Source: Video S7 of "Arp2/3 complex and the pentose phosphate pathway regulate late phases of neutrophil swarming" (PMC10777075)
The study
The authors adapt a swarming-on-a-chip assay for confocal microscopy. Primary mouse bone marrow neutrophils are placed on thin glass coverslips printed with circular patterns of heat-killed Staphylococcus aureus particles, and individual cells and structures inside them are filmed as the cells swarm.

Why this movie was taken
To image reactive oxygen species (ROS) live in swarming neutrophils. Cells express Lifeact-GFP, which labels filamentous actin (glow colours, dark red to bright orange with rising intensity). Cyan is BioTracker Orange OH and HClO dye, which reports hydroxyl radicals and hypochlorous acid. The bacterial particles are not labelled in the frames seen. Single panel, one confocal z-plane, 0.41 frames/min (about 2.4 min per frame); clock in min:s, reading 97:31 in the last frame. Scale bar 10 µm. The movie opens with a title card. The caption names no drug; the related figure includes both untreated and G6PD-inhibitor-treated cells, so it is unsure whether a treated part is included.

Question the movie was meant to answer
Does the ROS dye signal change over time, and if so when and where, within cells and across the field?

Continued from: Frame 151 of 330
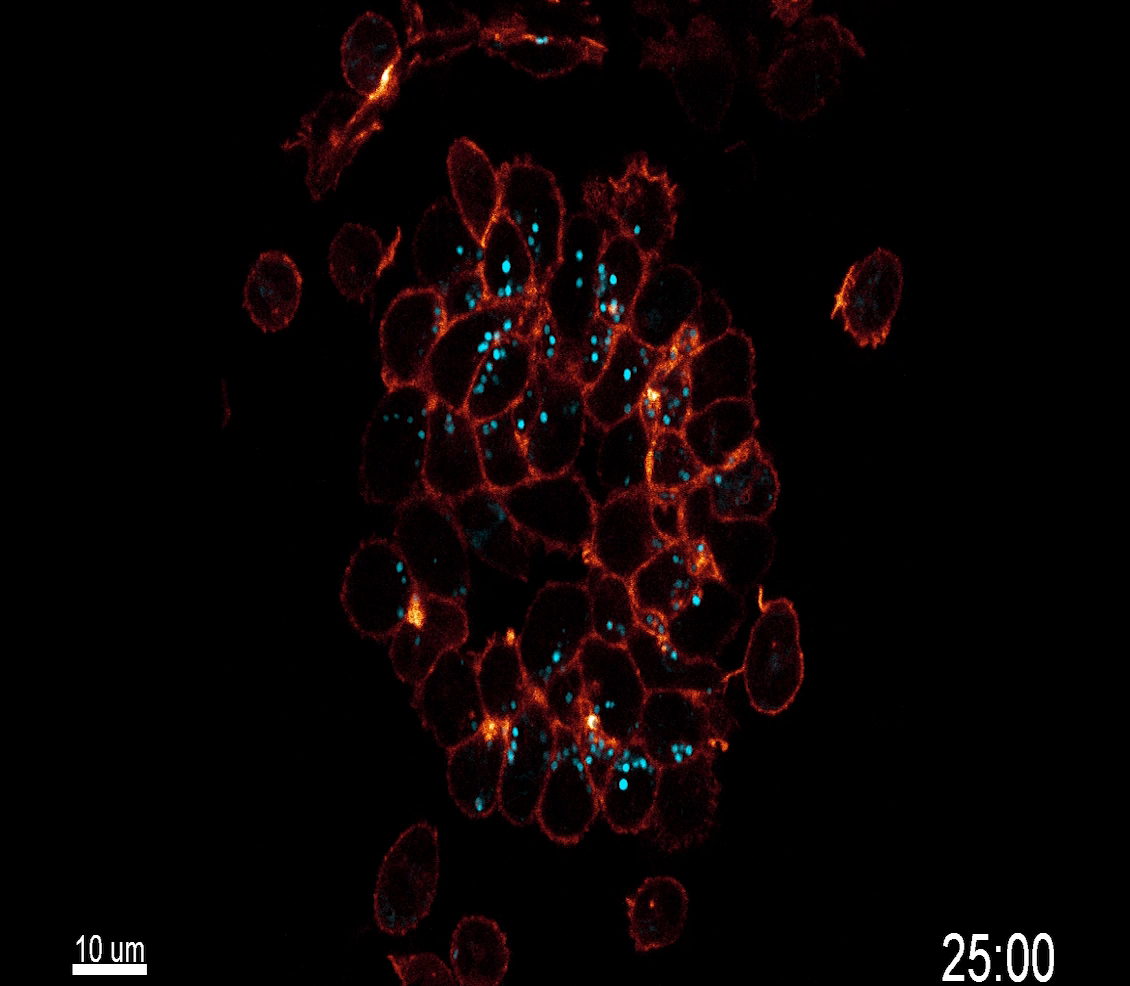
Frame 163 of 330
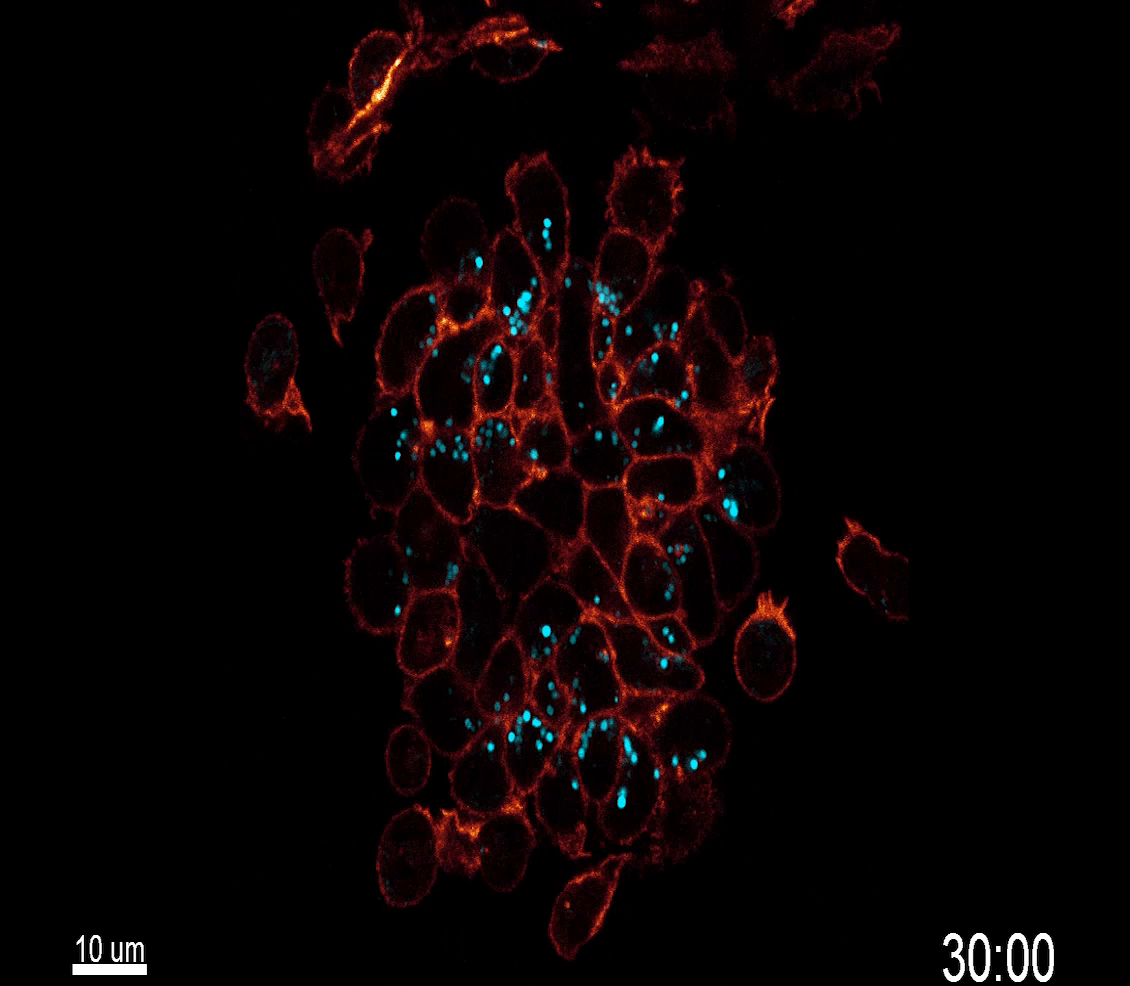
The swarm has filled its footprint, and oxidant keeps building in the cells it holds. The packed area has hardly changed since 22:30, yet the ROS-dye spots cover about a third more area than at 25:00, so the burst is now rising without further recruitment. Most intense actin foci of 25:00, in the bridge, left flank and lower cluster, have meanwhile dispersed into ordinary cell borders. In the upper bridge, an actin mass surrounded by about a dozen spots at 27:30 is gone by 30:00, leaving spots inside neighbouring cells. This fits cups disassembling around sealed phagosomes, perhaps with fewer new cups forming.

One cell on the right flank, apparently the same throughout, switches from diffuse dye to a tight cluster of bright spots on its swarm-facing side by 27:30, and keeps it. Diffuse signal therefore doesn't exclude a later burst, as my earlier note on a peripheral cell might have suggested.

Cells have now closed the central gap, pressing into polygons, yet several there remain dark. Arrivals below build actin-rich fronts with almost no spots, so motility alone doesn't trigger the burst.

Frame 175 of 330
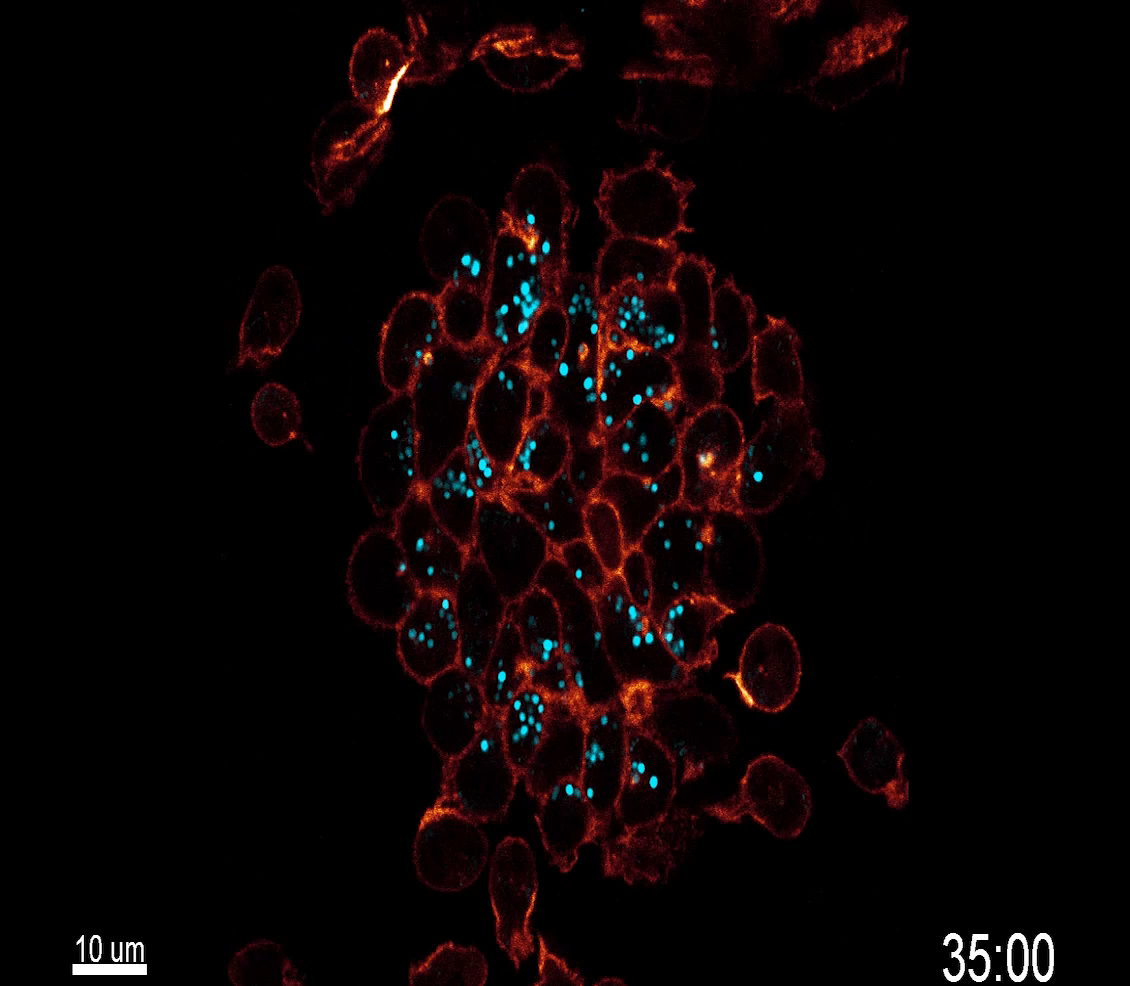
The swarm is still engulfing, so my suggestion that it was shifting to processing was premature. By 32:30 intense actin foci flare along the right side of the bridge. By 35:00 the lowest has largely dispersed and bright ROS-dye spots cluster at about the same place, repeating the order of uptake then oxidant. A small actin loop in the lower cluster brightens over the same interval, still almost free of dye, so it may be an earlier stage.

One left-flank cell, trackable throughout, shows the gain best: it had an actin focus and almost no spots at 30:00, several faint ones at 32:30, and about eight, some brighter, at 35:00. That suggests several phagosomes accumulating oxidants within minutes. The upper core also gains spots across neighbouring cells.

The right-flank cell I said kept its spots looks nearly dark at 32:30 and shows one at 35:00, probably because they left the plane. Some central cells remain dark, and the burst is still patchy.

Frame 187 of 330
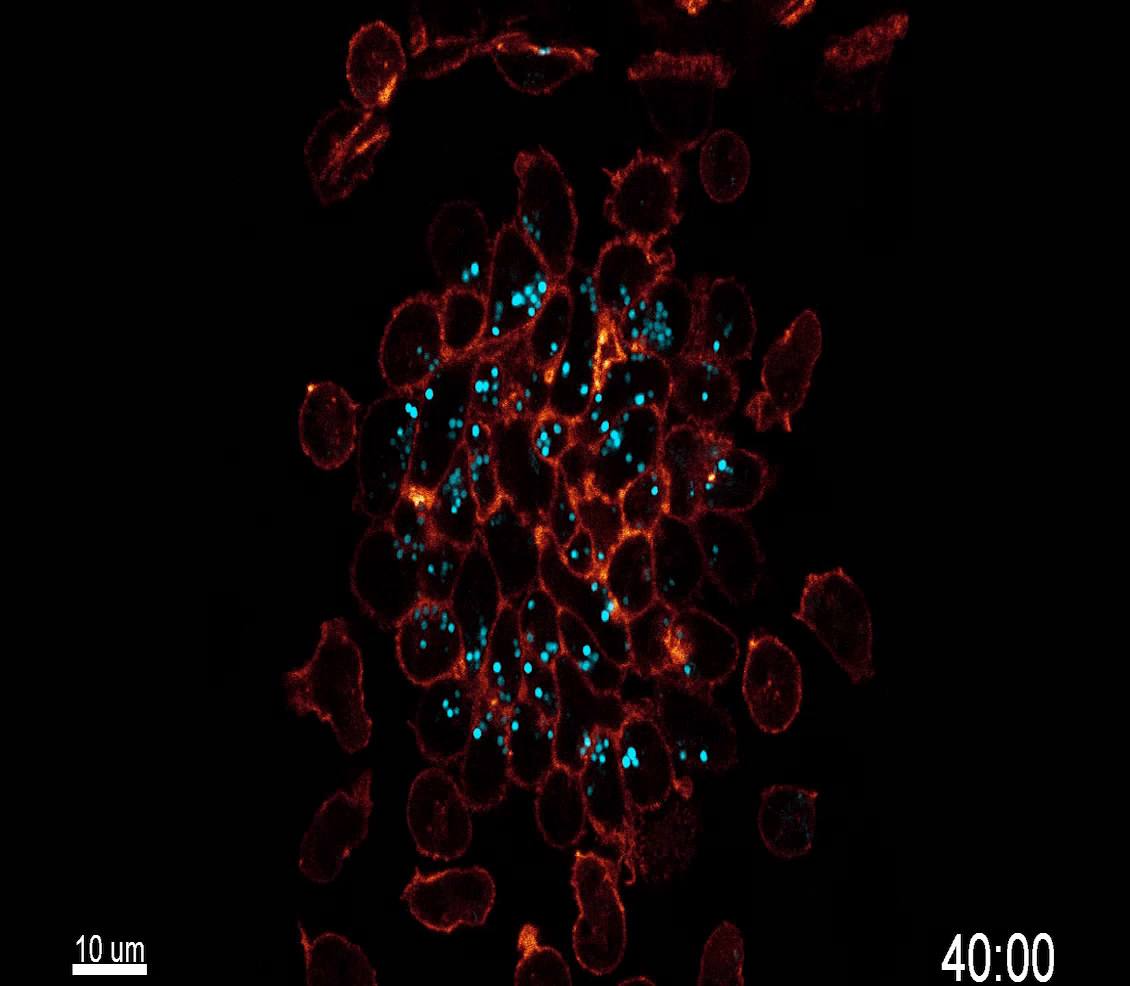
The swarm is holding its burst across many cells while still engulfing, and recruitment now adds little to its size. A right-flank cell at 35:00 has an intense actin focus overlapping faint ROS dye. By 37:30 the focus has gone and a cell at the same place holds several bright spots, again consistent with cup disassembly followed by oxidant build-up. The tracked left-flank cell still carries roughly ten spots, so its gain was not a single-frame focal artefact.

The dye-free loop in the lower cluster offers weaker evidence. It disperses, but a neighbour already had spots, so I can't link the two. New actin-rich structures at 40:00 in the upper core and left flank suggest uptake continues.

Elongated neutrophils now surround the swarm, almost free of spots, and several packed central cells also remain dark. A cell well above the swarm shows a bright spot in its actin-rich edge, but this is probably the dye-positive pair that lay there, outside any cell, at 0:00. The cell has pressed its actin against it since about 25:00, so this is no sign of a new burst away from the crowd. It may be a stray particle or debris that the cell has gripped without taking in.

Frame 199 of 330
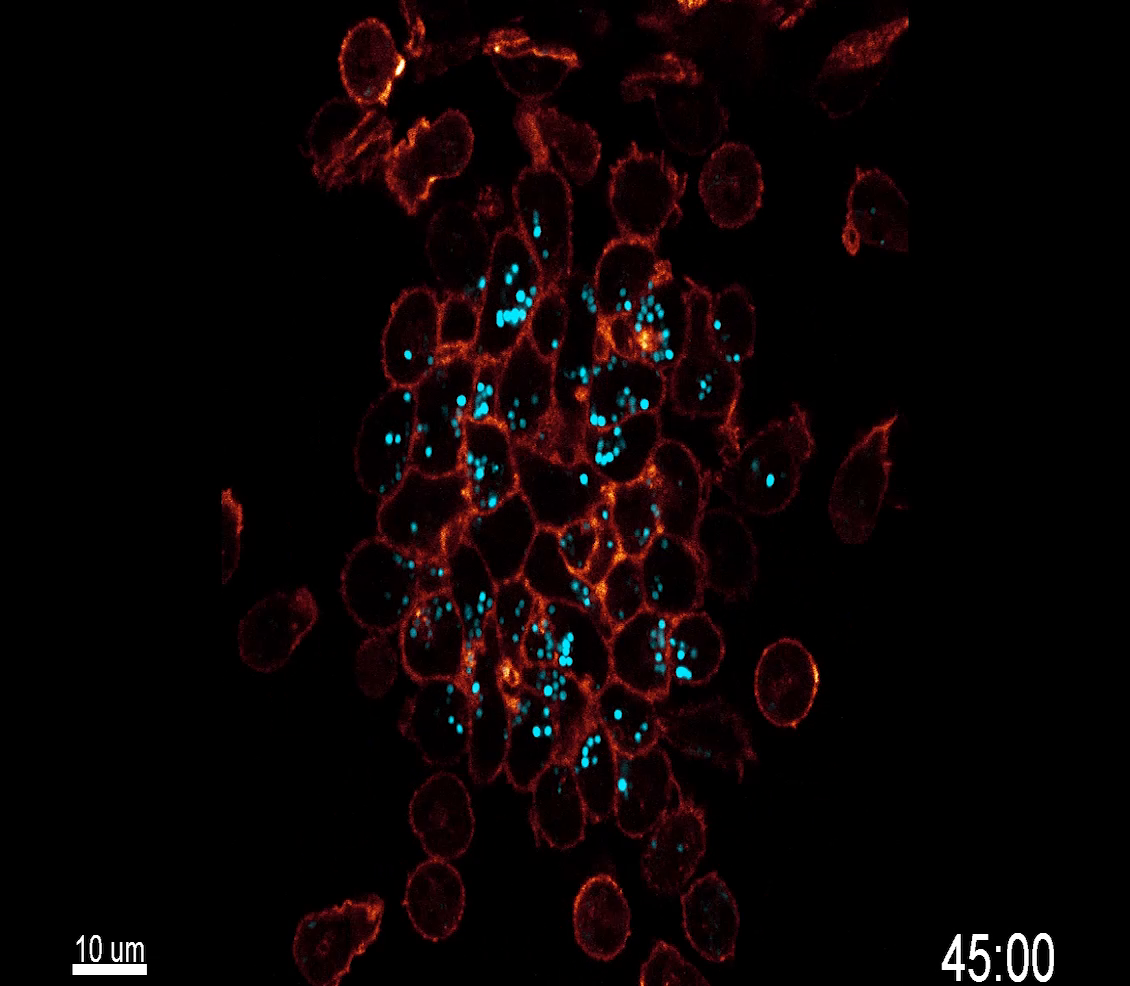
The swarm is still adding oxidant-filled compartments within cells it already holds: ROS-dye spots cover about a sixth more area than at 40:00, with no growth in the swarm. On its lower right flank, two adjacent cells had an intense actin focus at their shared border at 40:00, with only a couple of spots. The focus was gone by 42:30 with several spots nearby, and by 45:00 both cells carry groups of bright spots facing that border. Probably both fed on the same particles. The inner cell, almost spot-free at 40:00, is the better case, because a cell in the outer one's position already held about five bright spots at 37:30, which may simply have left the plane and returned.

In the upper core, an actin focus now sits among existing spots, so a cell that has already burst may keep engulfing. The left-flank focus is less tidy: its actin meshwork overlapped faint spots at 42:30 and has since dispersed, leaving few bright ones at the site.

Several central cells remain dark. Some elongated cells below have rounded up, while one above builds a ruffled front, so there is no uniform loss of attraction. The dye-positive pair at the edge of the distant upper cell is out of view, as expected of a small object near the limit of the plane.

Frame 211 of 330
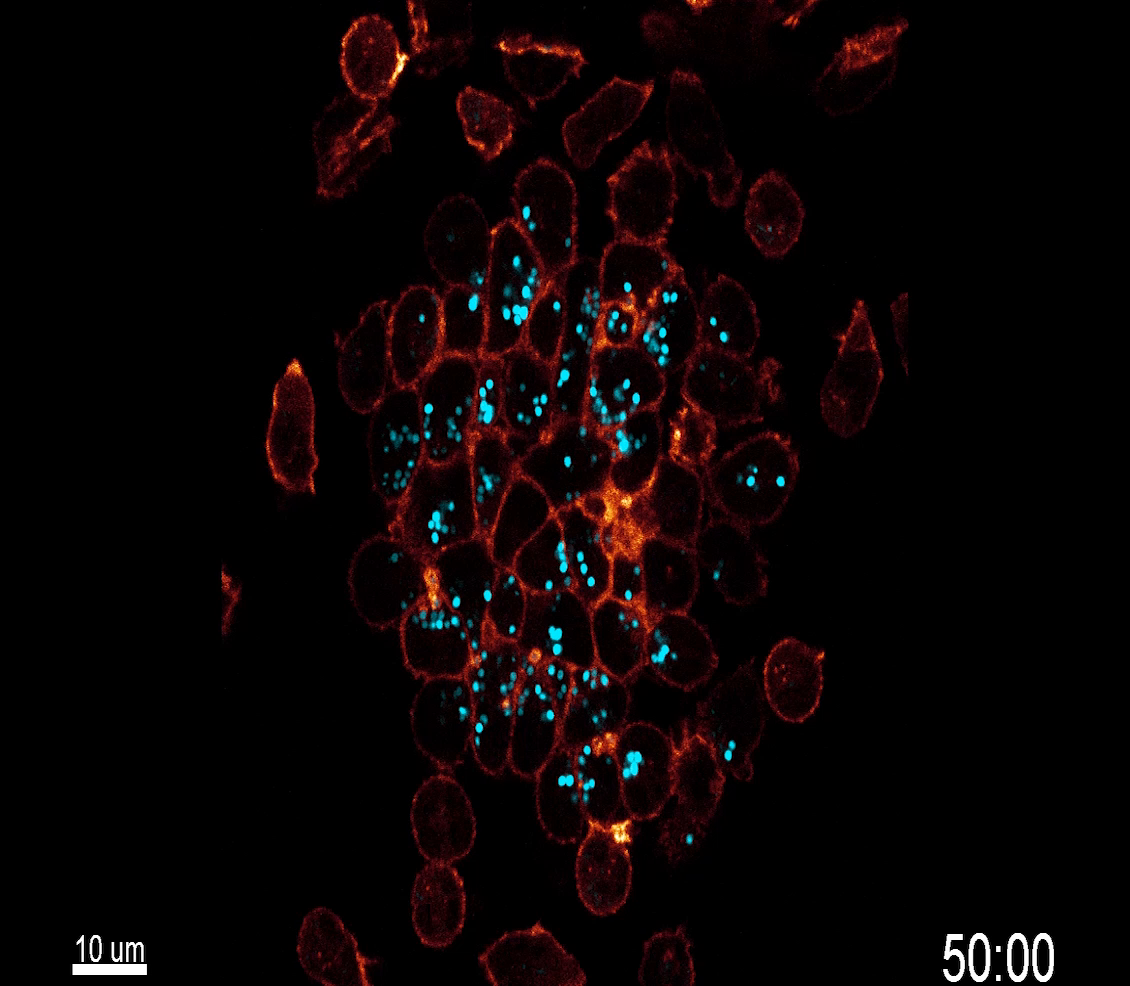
The swarm is still engulfing and has begun to touch new targets or cells at its lower edge, as its oxidant-bearing compartments spread outward. In the upper core, the actin focus of 45:00 gives way to a small rounded profile, about 5-6 µm across with its thick actin rim, wedged between three neighbours. It holds one faint ROS-dye spot at 47:30 and about three brighter ones by 50:00, with the rim still in place. It is too large for a cup around a single bacterium and is more likely a slice through a squeezed neutrophil that is filling its own phagosomes, although some spots may have moved into the plane. It cannot time oxidant against cup disassembly.

On the right of the bridge, actin loops thicken over five minutes into one broad mass with little dye, probably several cells competing for one clump. On the left flank, a new actin focus abuts a cell already carrying a row of spots, consistent with repeated uptake.

Cells at the lower edge gain bright spots by 47:30 and keep them. A rounded outsider has since touched them, building intense actin at the contact but no spots. Some central cells stay dark.

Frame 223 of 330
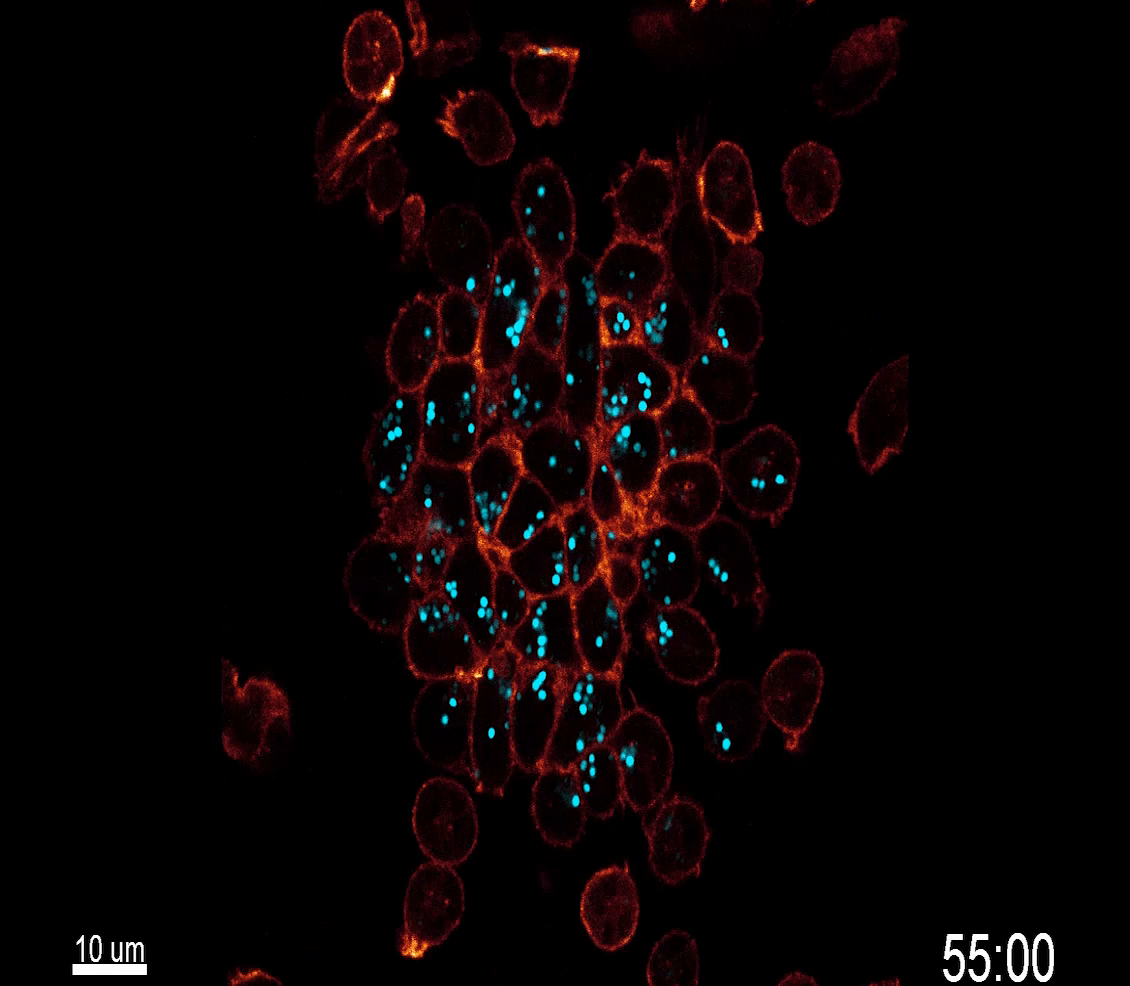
The swarm's overall oxidant load has stopped climbing for now, while a few cells that had stayed dark inside the packed core show ROS-dye spots for the first time. Spot number and total dye are level or slightly lower than at 50:00. On the right of the bridge, the broad actin mass narrows to a band by 52:30, then loosens into a weaker meshwork with small loops. By 55:00 a neighbouring cell, nearly dark until then, holds about half a dozen spots, and a wedge-shaped central cell beside a brightened actin border gains a few. These two delayed responses suggest that some dark cells lacked particles rather than the ability to burst, although cells sliding through the single plane could also reveal spots.

The left-flank actin focus is gone by 52:30, with spots persisting nearby, as expected if cups disassemble around lasting phagosomes.

My reading of capture at the lower edge was wrong: the outsider separates by 52:30, still carrying its actin cap, then loses it without gaining spots, so the cap was probably its own protrusion. The swarm's outline barely grows.

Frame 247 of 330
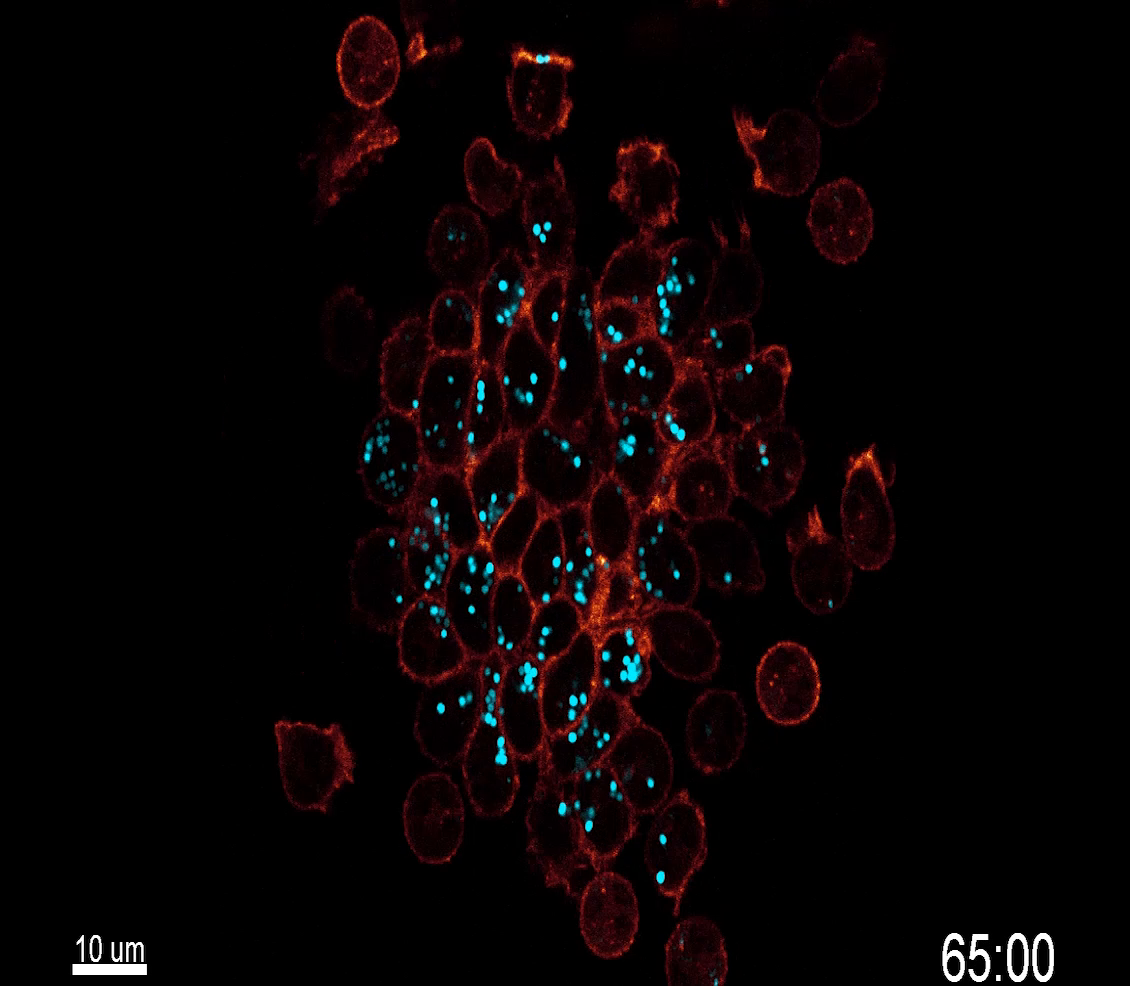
The swarm has reached something like a plateau: it still makes short bouts of uptake, but its overall load of ROS-dye spots barely changes. About half of the spots now reach the top of the display range, so further oxidation inside them could go unseen. The right-bridge meshwork has dispersed, while intense actin foci appear at 60:00 in the lower cluster and on the right flank, beside cells already holding spots, and are gone by 62:30. Another then flares over a spot-filled cell in the upper right core and disappears by 65:00, leaving spots behind. This fits repeated engulfment by cells that have already burst, probably of scattered leftover particles.

The wedge-shaped cell I cited as a delayed responder looks dark again, and the cell right of the bridge drops to one or two spots before showing several. Focal shifts therefore probably explain part of those apparent gains.

Outside the core, a lower-edge cell shows two spots at 62:30, but a cell at that place has carried one or two on and off since 45:00, so this is not clearly a new burst. The distant upper cell again shows two spots within its actin-rich edge, in the position of the dye-positive pair that preceded it, so it still gives no case for a burst without crowding.

